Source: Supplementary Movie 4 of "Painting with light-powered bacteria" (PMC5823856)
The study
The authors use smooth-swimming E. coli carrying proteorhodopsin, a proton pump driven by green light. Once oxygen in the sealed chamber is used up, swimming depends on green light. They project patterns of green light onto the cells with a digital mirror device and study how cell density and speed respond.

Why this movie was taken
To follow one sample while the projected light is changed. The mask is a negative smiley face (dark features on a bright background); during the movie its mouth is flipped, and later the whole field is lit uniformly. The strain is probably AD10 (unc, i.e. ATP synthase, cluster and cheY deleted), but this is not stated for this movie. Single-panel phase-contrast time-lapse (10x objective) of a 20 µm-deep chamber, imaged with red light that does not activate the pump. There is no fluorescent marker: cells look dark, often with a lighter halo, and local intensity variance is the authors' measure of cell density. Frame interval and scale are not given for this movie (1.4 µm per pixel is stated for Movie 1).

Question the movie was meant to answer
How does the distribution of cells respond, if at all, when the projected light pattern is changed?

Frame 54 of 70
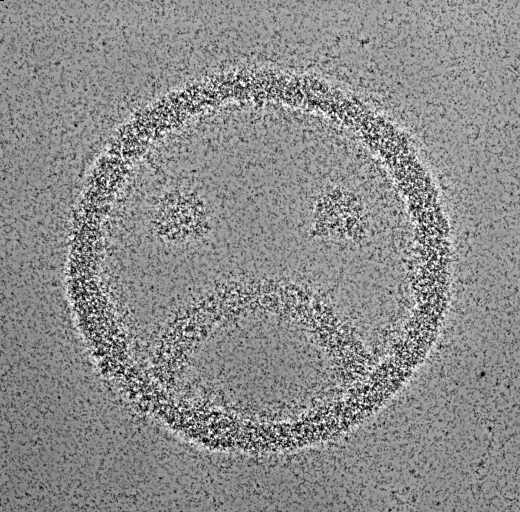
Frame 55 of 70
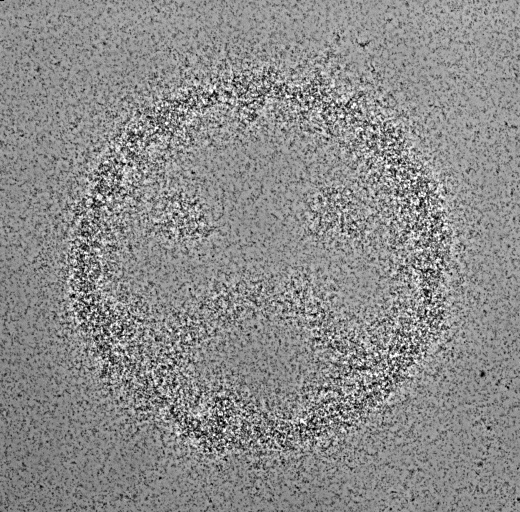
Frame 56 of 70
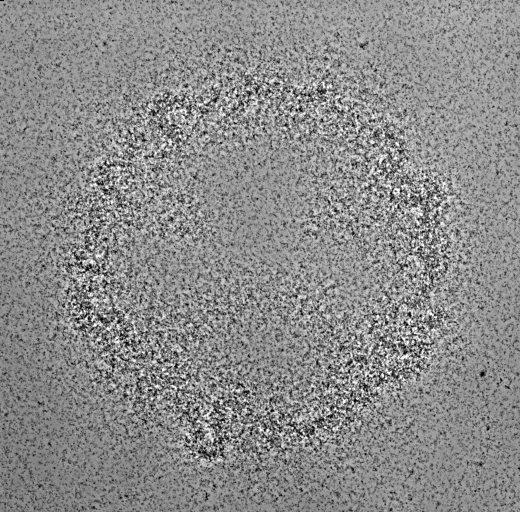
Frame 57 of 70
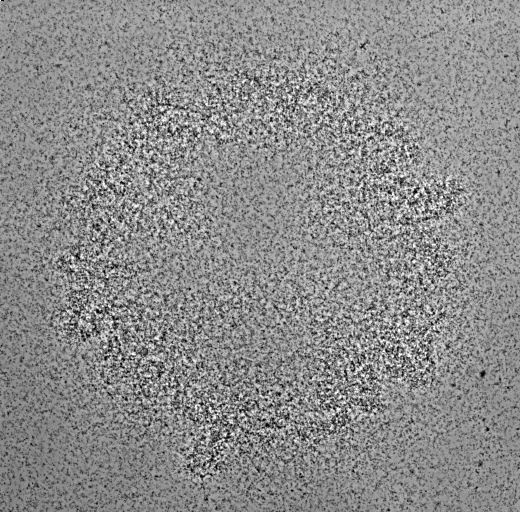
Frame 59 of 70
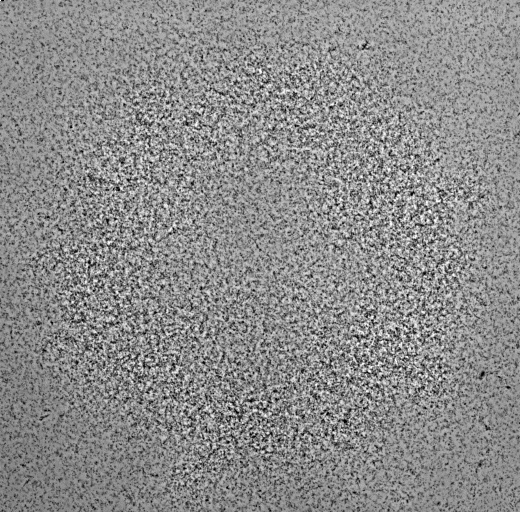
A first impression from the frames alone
A uniform band of re-energised cells breaks into advancing tongues instead of spreading smoothly. Seen: the outline was smooth and nearly even until frame 52. After release it develops lobes and notches, and some lobes advance into the reservoir as coherent masses until about frame 58, then soften. Established: independent random swimmers smooth a band, while dense pusher suspensions generate collective flows, and these begin above a threshold density. Inference: the stored band is released above that threshold, becomes unstable, and falls quiet as it dilutes itself. A light-written shape would then act as a transient active-fluid jet source. Uneven speed recovery, a weak convective flow, or small density irregularities already in the band could also contribute.

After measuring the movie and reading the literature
Released band of bacteria breaks into tongues
In one recorded release, the edge of a dense ring of light-powered bacteria did not blur evenly: up to five tongues, the longest about 50 micrometres, pushed out and then faded, much like a known instability of crowded swimmers that the authors mention to their reviewers.

In the one full release recorded, the ring of stored bacteria breaks into tongues when the whole field is lit. The outer edge wanders by about 2 px at frame 52 and by 12 px at frame 58, twice what random texture gives. Protrusions beyond every random-texture null number 2, 4, 5 and 3 in frames 56-59; three of them persist at the same angles over frames 57-59. The longest is 38 px, about 54 um. They are visible in raw crops.

What could not be tested comes first. Frames are too far apart to measure flow. There is no repeat, density series or light map, and none of the 3 other movies releases a dense band. Collective flow is therefore inferred.

Are the tongues just dense spots spreading out? The measured pre-release band was spread equally in all directions and fitted to each frame. By frames 57-58 the real band held 4.2 times the predicted irregularity (CI 3.6-9.1; 15 of 18 sectors), and still about 3 times after allowing for saturation. The excess lies at 40-110 px; broader irregularities are no stronger than predicted, and in the first interval after release there is no excess. The irregularity never exceeds its pre-release level. So simple independent spreading does not explain the narrow tongues, though stored irregularity matters: the main tongue starts on the densest stretch of the ring, there since frame 1, while most others are not clearly seeded.

The best explanation, at about 0.65, is a collective instability of a crowded swimmer suspension that ends as it dilutes. The same group reports collective motion at OD of about 10 or more; the ring's variance is at least 2.8 times the mixed value and loading was up to OD 8, but this movie's OD is not given. Against it, the mouth, whose core was not much less dense, faded without visible tongues. Uneven speed recovery or light remains open.

The finding is not new to the authors. Their text says only that uniform light erases patterns, but the Peer Review File says that inverting dense negative patterns gives 'collective motion and instabilities of the boundaries', kept for a future publication. Sokolov et al. 2018 published a closely similar instability for released bacterial droplets (PMC5883006). What is left is a single, previously unquantified example in a light-written ring. Video-rate filming with tracer beads over a density series would settle the mechanism.

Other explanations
A. Pre-existing dense spots spreading independently and isotropically: about 0.08 as sole cause, but real as a seed. 1 of 5 tongue sites checked (106 deg) starts on the densest stretch of the band (z = 2.6), present since frame 1; another (340 deg) is mildly dense (z = 1.3); 33, 160 and 235 deg are not (0.2, 0.3, -1.0). Pre-release density correlates with later outflow (r = 0.48, rotation p = 0.02; 0.23 without the main tongue). Against sole cause: the model shortfall above.

B. Uneven speed recovery or uneven green light: about 0.17. Place-dependent speeds are not covered by the isotropic model, and illumination was not measured, so this is not excluded. Against: tongues are narrow, with notches beside them, at scattered angles, where uneven light should be broad (inference).

C. Convective or chamber flow: about 0.04. Tongues point outward at the bottom, right and left rather than one way; fixed dark debris stays put.

D. Measurement artefact (saturating variance, display filtering, random texture): about 0.03. Textured null fails, power-law correction leaves the excess, tongues visible in raw crops. Saturation could still change the size of the ratios, and frozen texture inflates the pre-release power.

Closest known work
NEAREST OPENED: PMC5883006 (Sokolov et al. 2018, Instability of expanding bacterial droplets; passages read). Same: very concentrated motile bacteria released into dilute fluid; unstable edge, faster where more curved; smooth expansion when starting density is lower; attributed to self-propulsion plus hydrodynamic interactions. Differs: droplet gathered by a spinning particle in a film; PIV and theory given. 

LEFT AS NEW: one unquantified-in-print example in a light-written ring in a 20 um chamber, and a hint that stored density excesses seed the main tongue.

PMC5823856 Peer Review File: same system, same kind of phenomenon, stated without data.

PMC6534614 (Arlt et al. 2019; passages): same light-powered bacteria, collective motion at OD about 10 or more; steady states, no release instability in passages read.

PMC6299137 (Patteson et al. 2018; passages): collective flows erode a passive domain in swarms; no stored band released.

PMC6092124 and PMC9117307 (passages): light-shaped E. coli density; no release instability in passages read.

From memory, unchecked: theory of unstable sheets of active matter (Miles et al. 2019). The promised follow-up was not found; it may lie outside the open collection.

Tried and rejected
Patch tracking for flow: works before release (0.88), noise-level after it (0.14), so uninformative about flow. Edge SD against spreading models: not decisive, because noisy models reach similar SDs. The 2.4-fold regrowth alone: not decisive, because power stays below its pre-release value and ballistic swimmers can show some revival; replaced by the direct comparison with isotropic models that include a ballistic term. First edge measure: contaminated by background after frame 57, replaced in a check. Preferred spacing: none. Mouth mirror-asymmetry: too different in geometry to serve as a control. A first version of the model comparison returned no output and was rerun.

